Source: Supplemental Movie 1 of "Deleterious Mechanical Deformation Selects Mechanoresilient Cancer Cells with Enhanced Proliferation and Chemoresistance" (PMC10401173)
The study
The authors push suspended human cancer cells by flow through microfluidic channels containing constrictions about the size of capillaries, and ask how cells respond to this mechanical deformation and whether the cells that come through differ from the starting population.

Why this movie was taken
It shows the microfluidic deformation assay in use. The cells are MCF7, a human breast cancer line, in suspension. The device is PDMS on glass, with rows of small pillars; gaps between pillars are 5 µm wide and the channel is 10 µm high. The selection device has 20 rows with 126 constrictions each, and is normally run by syringe pump at 100 µl per min; the flow rate for this clip is not stated. Single grey-scale view with no fluorescent marker indicated; two rows of pillars are in view. White arrows show flow direction (top to bottom). The printed clock runs from 20 to 340 ms, in steps of probably about 20 ms. No scale bar.

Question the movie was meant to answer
What do suspended cells do when flow carries them to gaps of this size, and on what time scale?

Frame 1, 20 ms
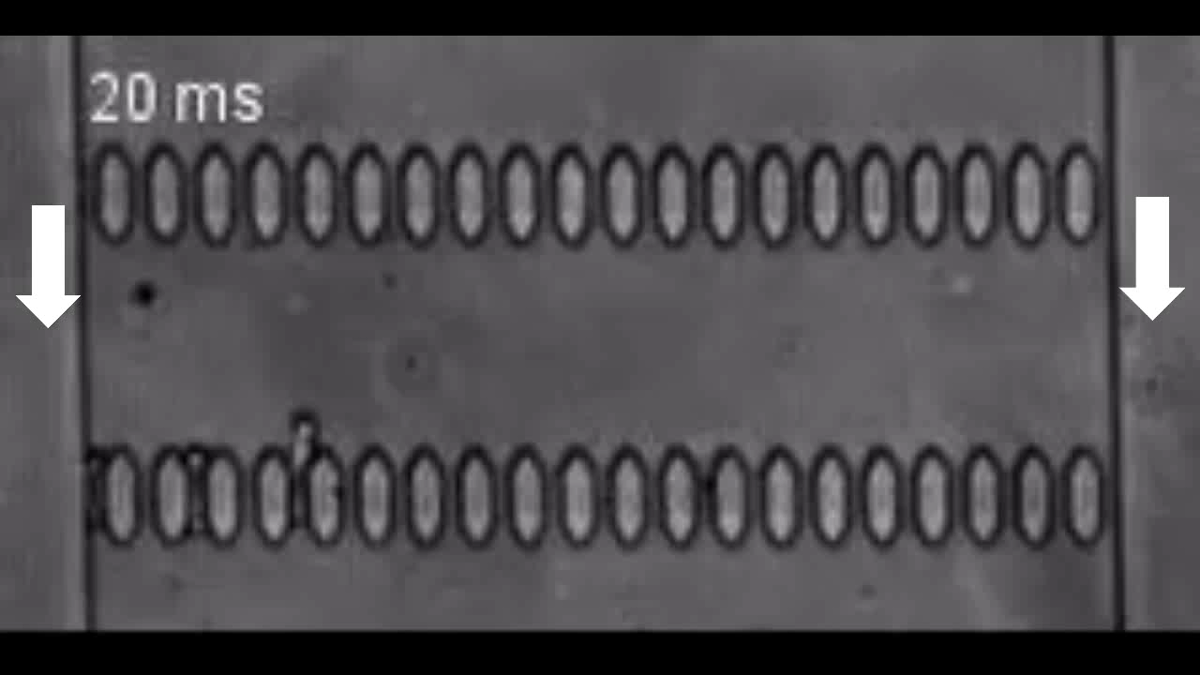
The system is a suspended MCF7 cell driven by fluid pressure against a gap much narrower than itself. MCF7 cells are epithelial breast cancer cells that round up when detached, typically to about 15–20 µm across, so the 10 µm ceiling should already flatten them before they meet the 5 µm gaps between pillars, roughly as a tumour cell in the circulation meets a capillary. To pass, a cell must lengthen along the flow. Its actin cortex and keratin network resist this, membrane folds supply extra surface, and the nucleus, usually the largest stiff part, probably sets the limit. Over tens of milliseconds the response should be mostly passive and viscoelastic, since cytoskeletal remodelling generally takes seconds or longer. The experiment asks whether cells deform and pass, stick or break, and how fast.

At 20 ms the upper row looks clear and no cell is evidently entering it. In the lower row, material occupies a few gaps near one side wall, and one body projects upstream from its gap, as expected of a cell or fragment held partway in. Whether these are intact cells, remnants or debris cannot be told without a label. The small dark spot between the rows is too compact to call a cell; whether it moves will help decide.

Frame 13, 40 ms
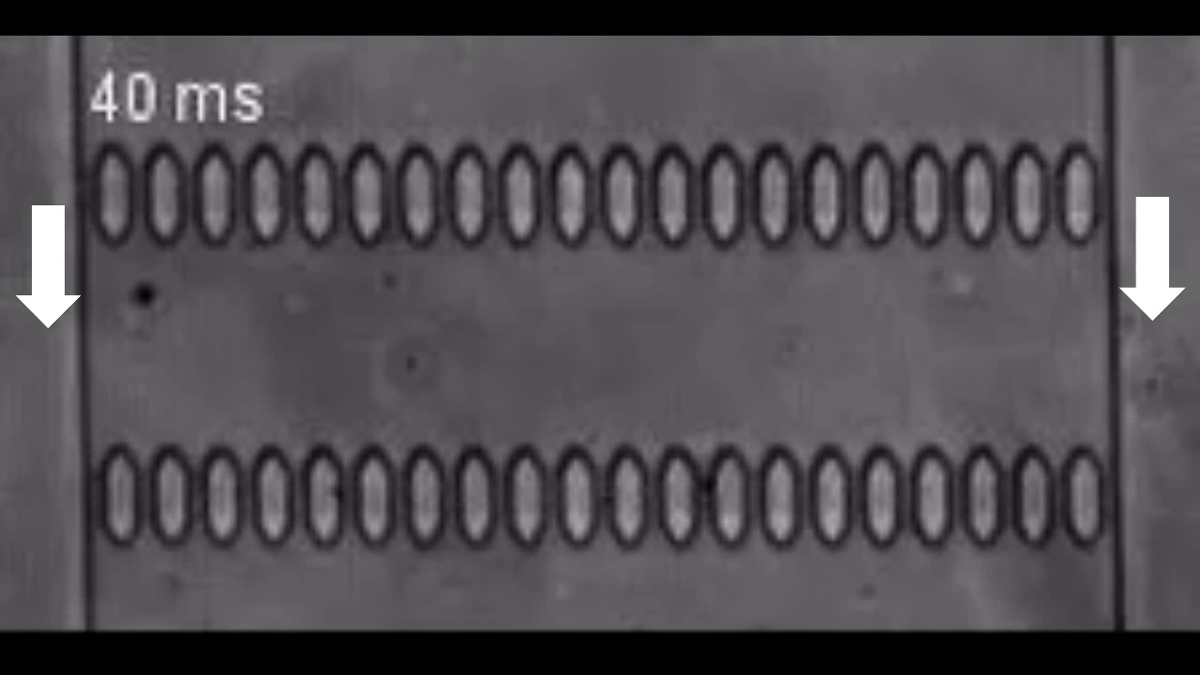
The cells held in the lower row have been carried out of their gaps within one clock step, which fits suspended MCF7 cells yielding to fluid pressure and squeezing through. At 20 ms, bodies occupied three gaps near the side wall, one of them still with its rear upstream. By 40 ms all three gaps are clear and nothing remains in the strip just downstream, so even the trailing body probably crossed its gap and left the view in about 20 ms or less. The passage itself falls between frames.

That speed favours passive viscoelastic stretching of cortex, cytoplasm and nucleus over active remodelling, and leaves little time for adhesion to the pillars. The clearance argues against the earlier option of lodged debris, but whether the cells stayed intact cannot be judged, though no obvious remnant is left in those gaps. The compact dark spot between the rows has not moved despite the flow, so it is probably stuck debris or a device defect.

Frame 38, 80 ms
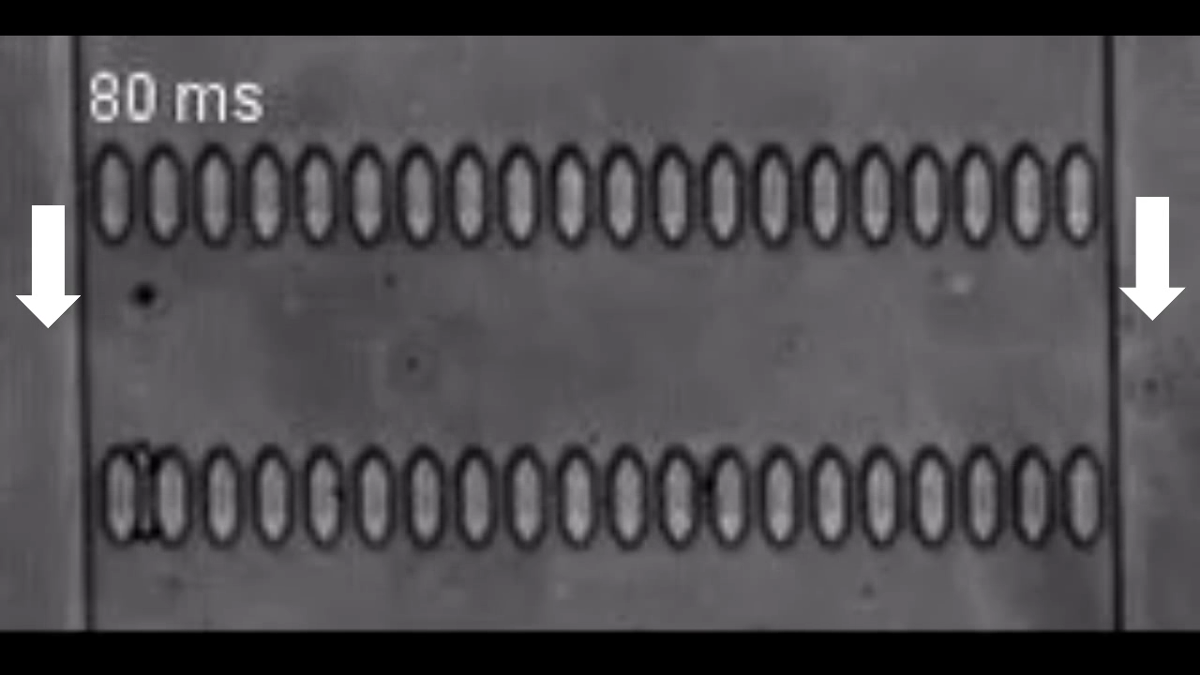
Single cells keep arriving and are forced through by pressure, each using its own gap. At 60 ms a cell filled the lower-row gap beside the opposite side wall from the earlier bodies or close to it; by 80 ms that gap is clear and a different cell occupies the gap at the other wall. Each was absent one step before, so the first cell spent less than about 40 ms in its gap; the second has not yet left.

The cell at 80 ms is drawn out along almost the whole pillar length, its rear just upstream and its front near the exit. With the 5 µm gap as a ruler it is roughly 30 µm long. If it fills the 5 by 10 µm passage, that is the volume of a sphere about 14 µm across, so the cell has about doubled its length. Cortex and nucleus must probably both deform for this, with membrane folds opening to supply surface. Membrane rupture cannot be excluded. Small dark marks in two other gaps stay put, so they are probably residue or pillar defects.

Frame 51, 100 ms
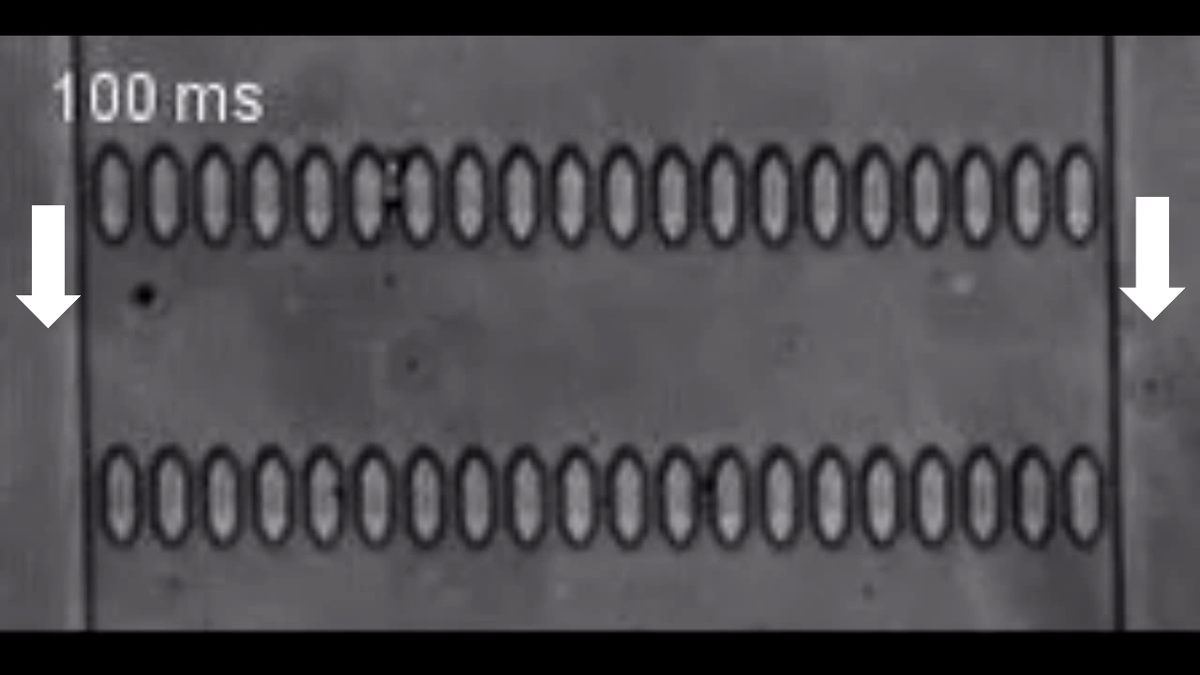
The elongated cell that was filling the lower-row gap near the side wall has now been pushed out, with no obvious remnant left behind. It was absent at 60 ms, so it spent less than about 40 ms in the gap, and its stretched shape at 80 ms was a stage of passage rather than arrest. Meanwhile another cell has entered the upper row, the first clearly caught there. It was not in view at 80 ms, yet its rear is now level with the entrance and its front has reached about two-thirds of the way along the pillars. The dark band there is probably refraction at the curved leading edge, with the exit side of the gap still open ahead of it; the nucleus cannot be identified without a label.

No cell is evident in the open strip in either frame, suggesting that cells cross it quickly and that squeezing is the slower phase, although fast cells could be blurred or missed. Each row probably imposes a fresh squeeze, perhaps before the cortex and nucleus fully recover their shape.

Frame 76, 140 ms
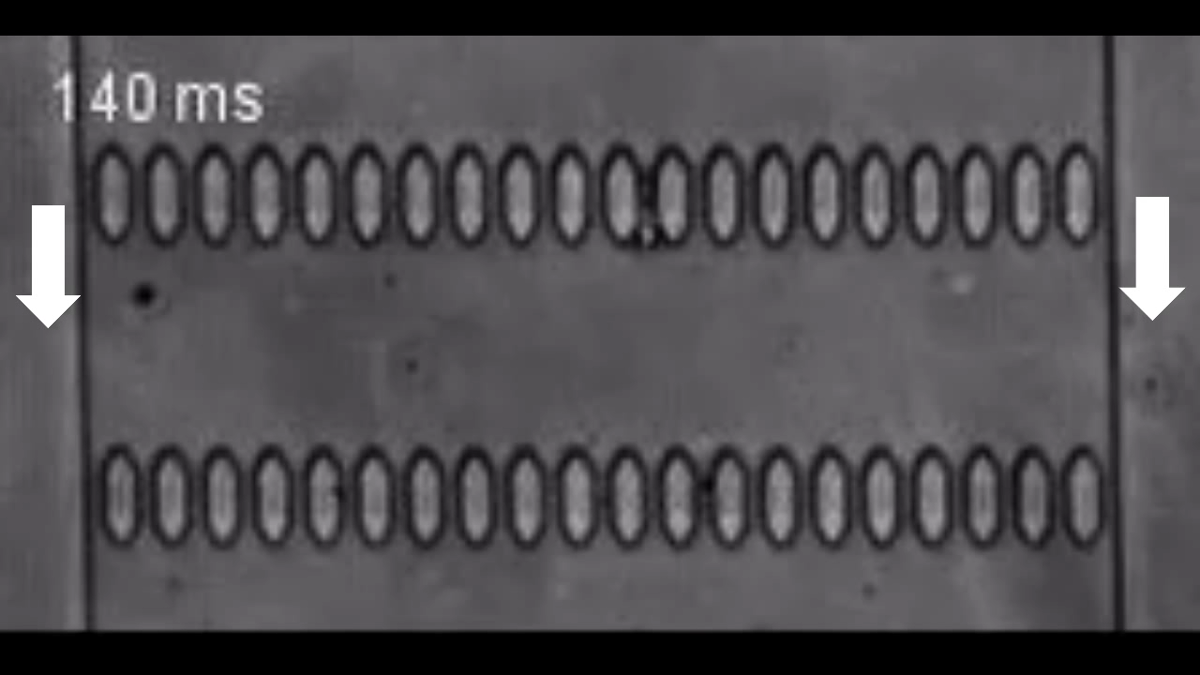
The cells continue to squeeze through singly, and the newest one seems to start widening again as it leaves its gap. At 140 ms this upper-row cell still trails a dark tail between the pillars, while its refractile front bulges at the exit to slightly more than the gap width. Elastic recoil of the stretched cortex, plus cytoplasm pushed forward from the confined rear, would explain this; the nucleus cannot be located.

The previous upper-row cell had gone by 120 ms, so it occupied its gap for less than about 40 ms. It is not evident in the strip or lower row, so it probably crossed both within 20 ms. A cell in the lower row at 120 ms lies several gaps to the side, so it is probably a different one that passed the upper row unseen; it too is gone by 140 ms. Such rapid transits leave little time for shape recovery between rows.

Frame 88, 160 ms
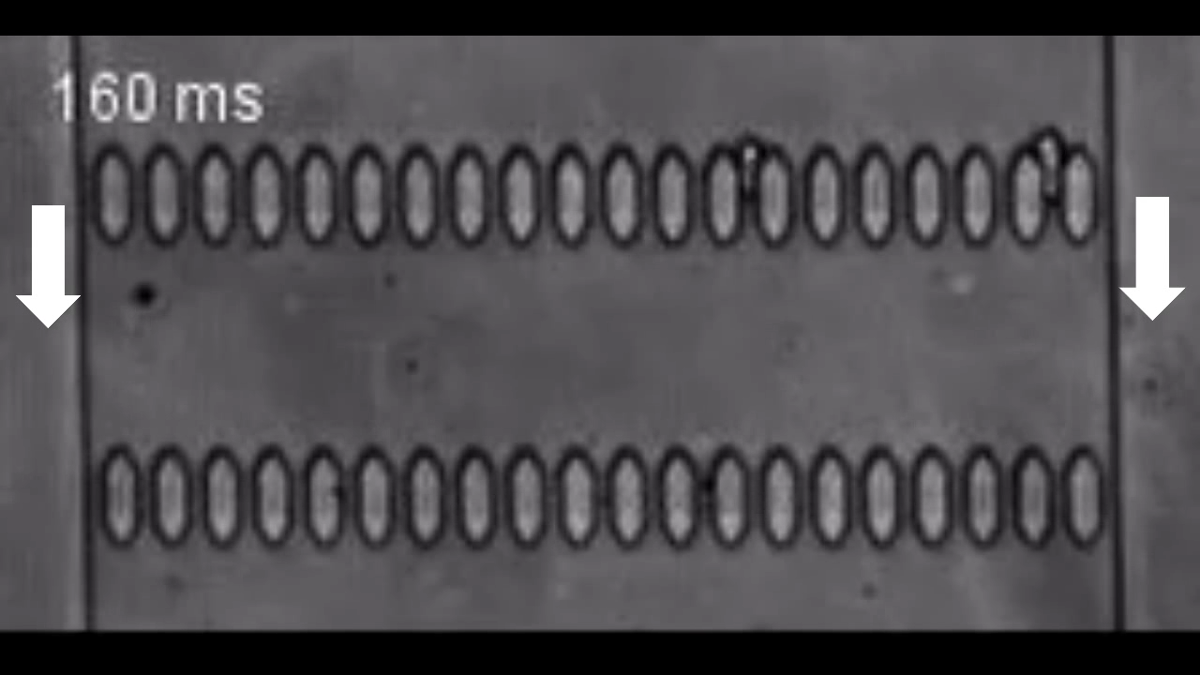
Two new cells are caught at the entry stage, the clearest view so far of how a squeeze begins. At 160 ms, cells occupy separate upper-row gaps, one beside the side wall. Each has pushed a narrow front about halfway along the pillars, while its rear remains at the entrance. The wall cell's rounded rear still bulges upstream, wider than the gap, whereas the other projects less, perhaps because it is smaller, softer or further along. Pressure is probably driving cytoplasm into the front while the cortex, and perhaps the nucleus, resists at the mouth; the nucleus cannot be located. Neither cell was in view at 140 ms, so approach and partial entry together took less than about 20 ms.

The cell that was bulging at its exit has gone, giving another gap occupancy below about 40 ms. The empty neighbouring gaps should let fluid bypass these cells, limiting pressure build-up behind each one.

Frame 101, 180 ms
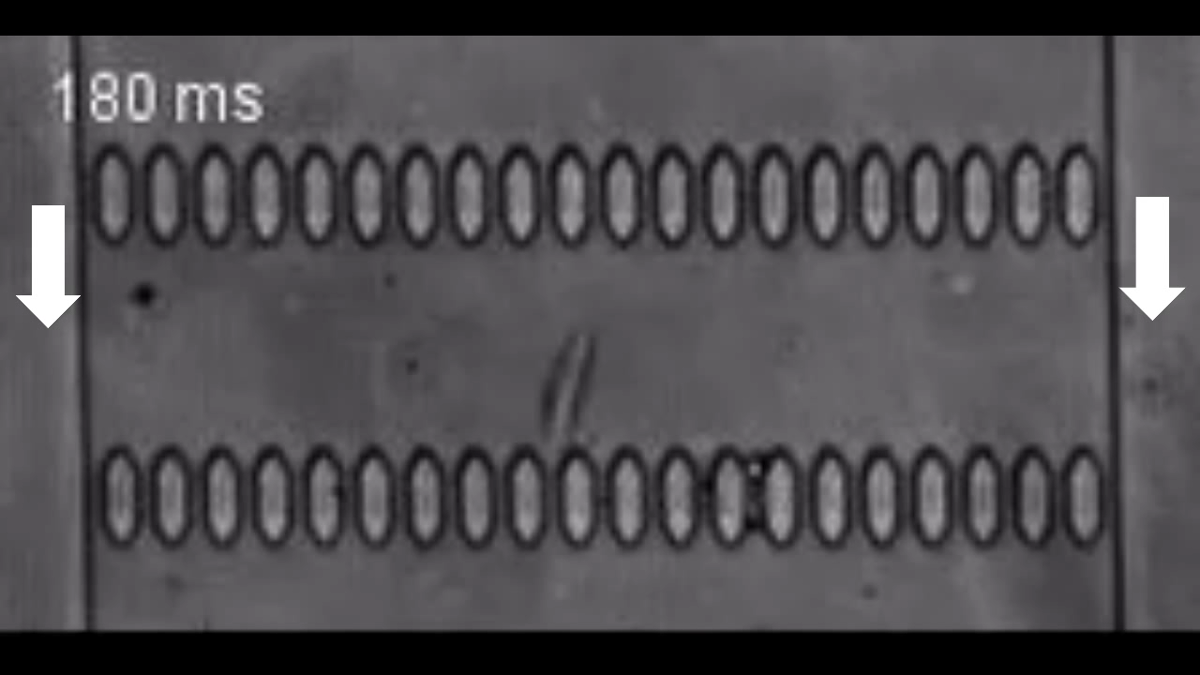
The cells cross the open space between rows much faster than they squeeze through a row. Both upper-row cells have left their gaps, and a cell now fills most of the lower-row gap directly downstream of one of them. It is probably the same cell: if so, it finished one passage, crossed the strip and was deep in the next gap within about 20 ms. The wall cell is no longer evident and probably crossed both rows.

A third cell is caught in the strip for the first time, as a slanted streak, mostly because it moves during the exposure, so its length is not cell length. This supports the earlier suspicion that cells in the strip are blurred or missed. The slant probably follows fluid curving toward a gap. Its width, roughly that of a pillar and well above the gap, suggests that it has already widened if it came through the upper row, as it must have since 160 ms. That tempers my earlier remark on shape recovery: partial elastic recoil may fit between rows, though nuclear recovery cannot be judged.

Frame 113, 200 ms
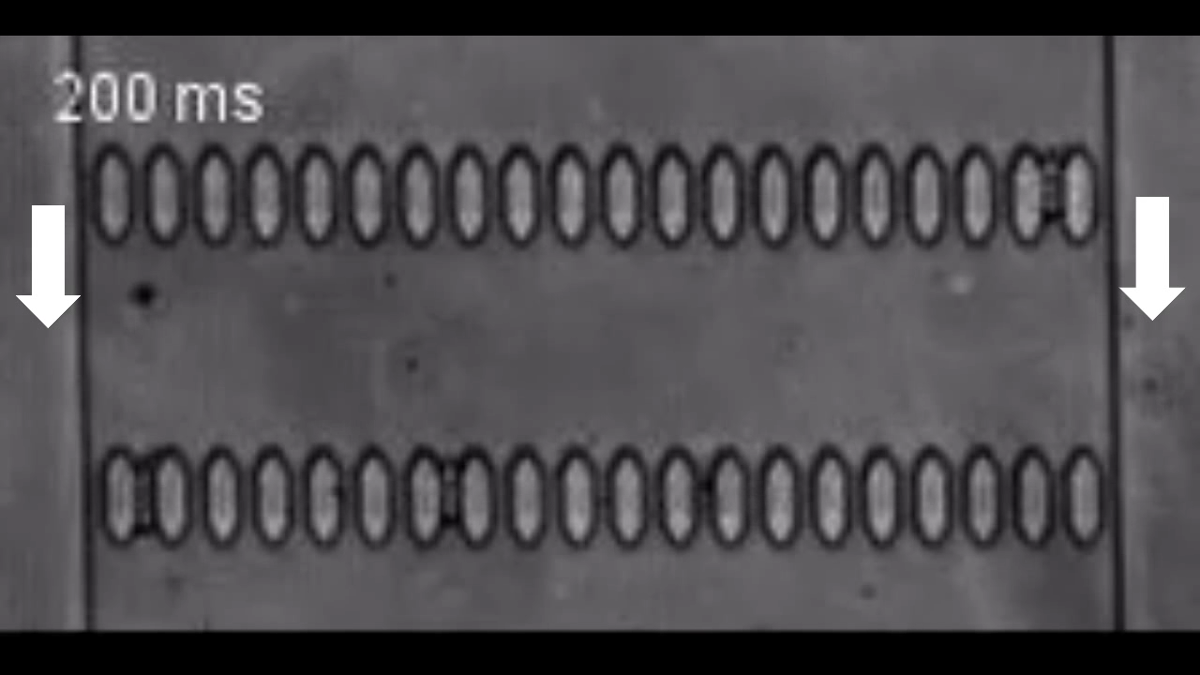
The cells keep the same rhythm: brief confinement in one gap, then release, with no sign of lasting arrest. The cell that filled a lower-row gap at 180 ms has left without obvious remnant, again after less than about 40 ms. Two other lower-row gaps, one beside a side wall, now hold cells, and a third cell is caught in the upper row beside the opposite wall. Each lies almost wholly between its pillars, so entry is largely complete and both ends are confined. Dark marks near the ends may be refraction at the curved front and rear; they do not locate the nucleus.

The streaking cell has gone from the strip. Its path pointed about two gaps away from the more central lower-row cell, so it more likely slipped through unseen than became that cell, though a sideways shift cannot be excluded. If so, at least two lower-row cells crossed the upper row and strip within about 20 ms, leaving little time for active cytoskeletal repair between squeezes.

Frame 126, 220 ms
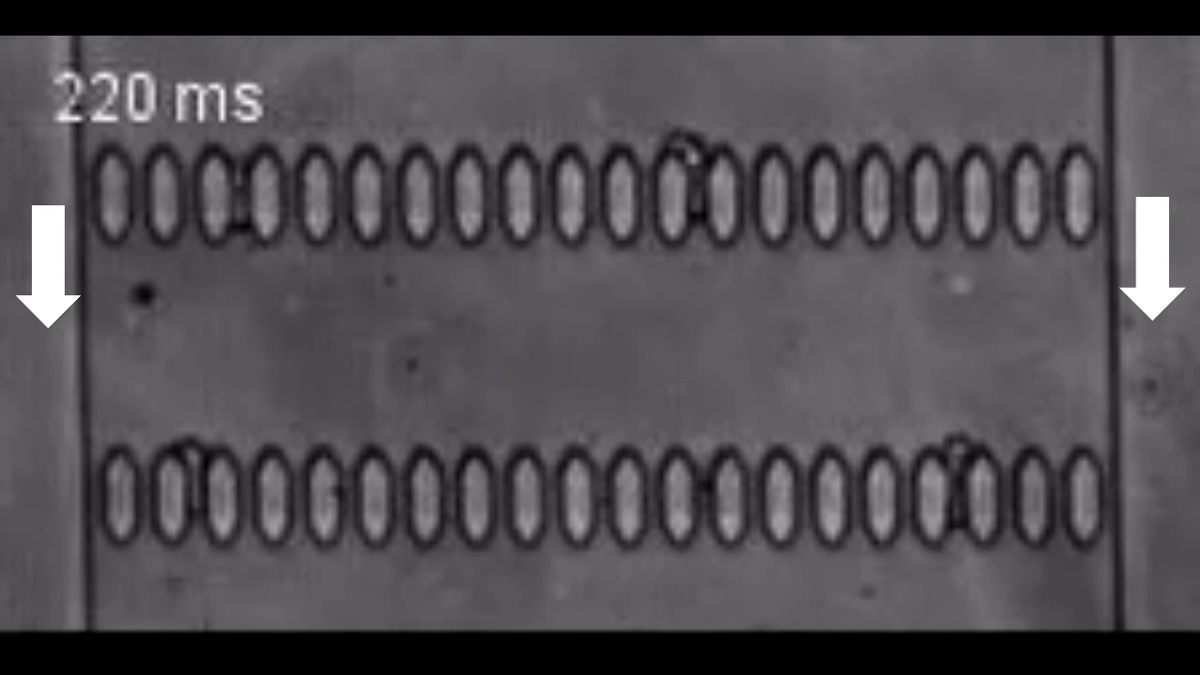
The cells are again caught mainly in the entry phase, with pressure feeding each cell body into a narrow front. By 220 ms the three cells seen at 200 ms have left their gaps without obvious remnants, and four other gaps, two per row, are occupied. Three of these cells still have rounded rears upstream while their fronts reach well into the gap. In the more central upper-row cell, the front is about three-quarters along the pillars and the rear drapes over one pillar's shoulder, so it probably arrived off-centre and is being drawn in sideways as the cortex bends around the pillar. The fourth cell lies almost wholly inside its gap.

Cells have been caught entering or fully confined more often than widening at an exit. This weakly suggests that entry and transit take longer than release, as expected if cortex and nucleus resist at the mouth. The lower-row cells cannot be matched confidently to cells seen earlier upstream.

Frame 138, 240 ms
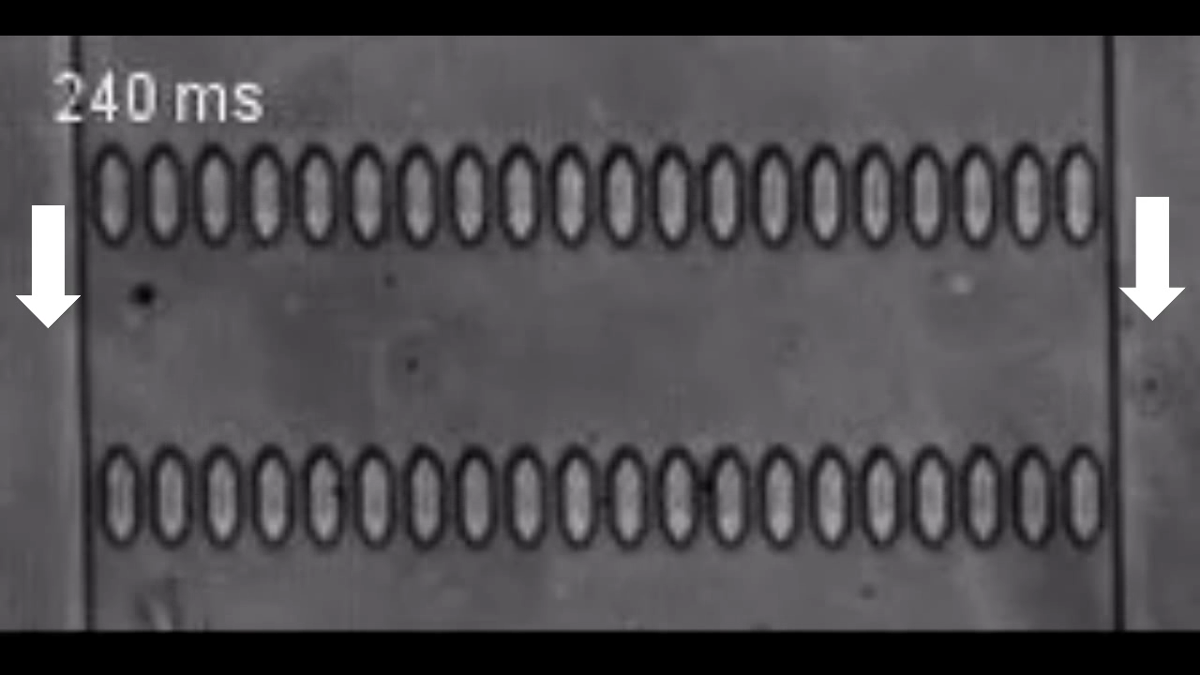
All four cells finished their squeeze and left within one clock step, so even partly entered cells are forced through in less than about 20 ms. At 220 ms three of them, including the one draped over a pillar shoulder, still had their rears upstream; by 240 ms both rows are clear except for the persistent small marks in the lower row. Off-centre arrival therefore delayed that cell too little to cause arrest. Once the cortex yields and the bulkiest part of the cell, perhaps the nucleus, passes the mouth, resistance probably falls and the rear follows quickly.

A faint streak just beyond the lower row is probably a cell moving during the exposure. Its axis leads back to the gap nearest the side wall, which was empty at 220 ms, not to the neighbouring gap that held a cell. It is therefore more likely a different cell that crossed the lower row unseen within this step, coming from the upper row or from further upstream. Its width is more than twice the gap, so it has probably already widened again. The two upper-row cells are not evident in the strip or lower row, so they have probably crossed both unseen; one of them may be the streak. No obvious fragments remain in the gaps, though subtle membrane or nuclear damage would be invisible here.

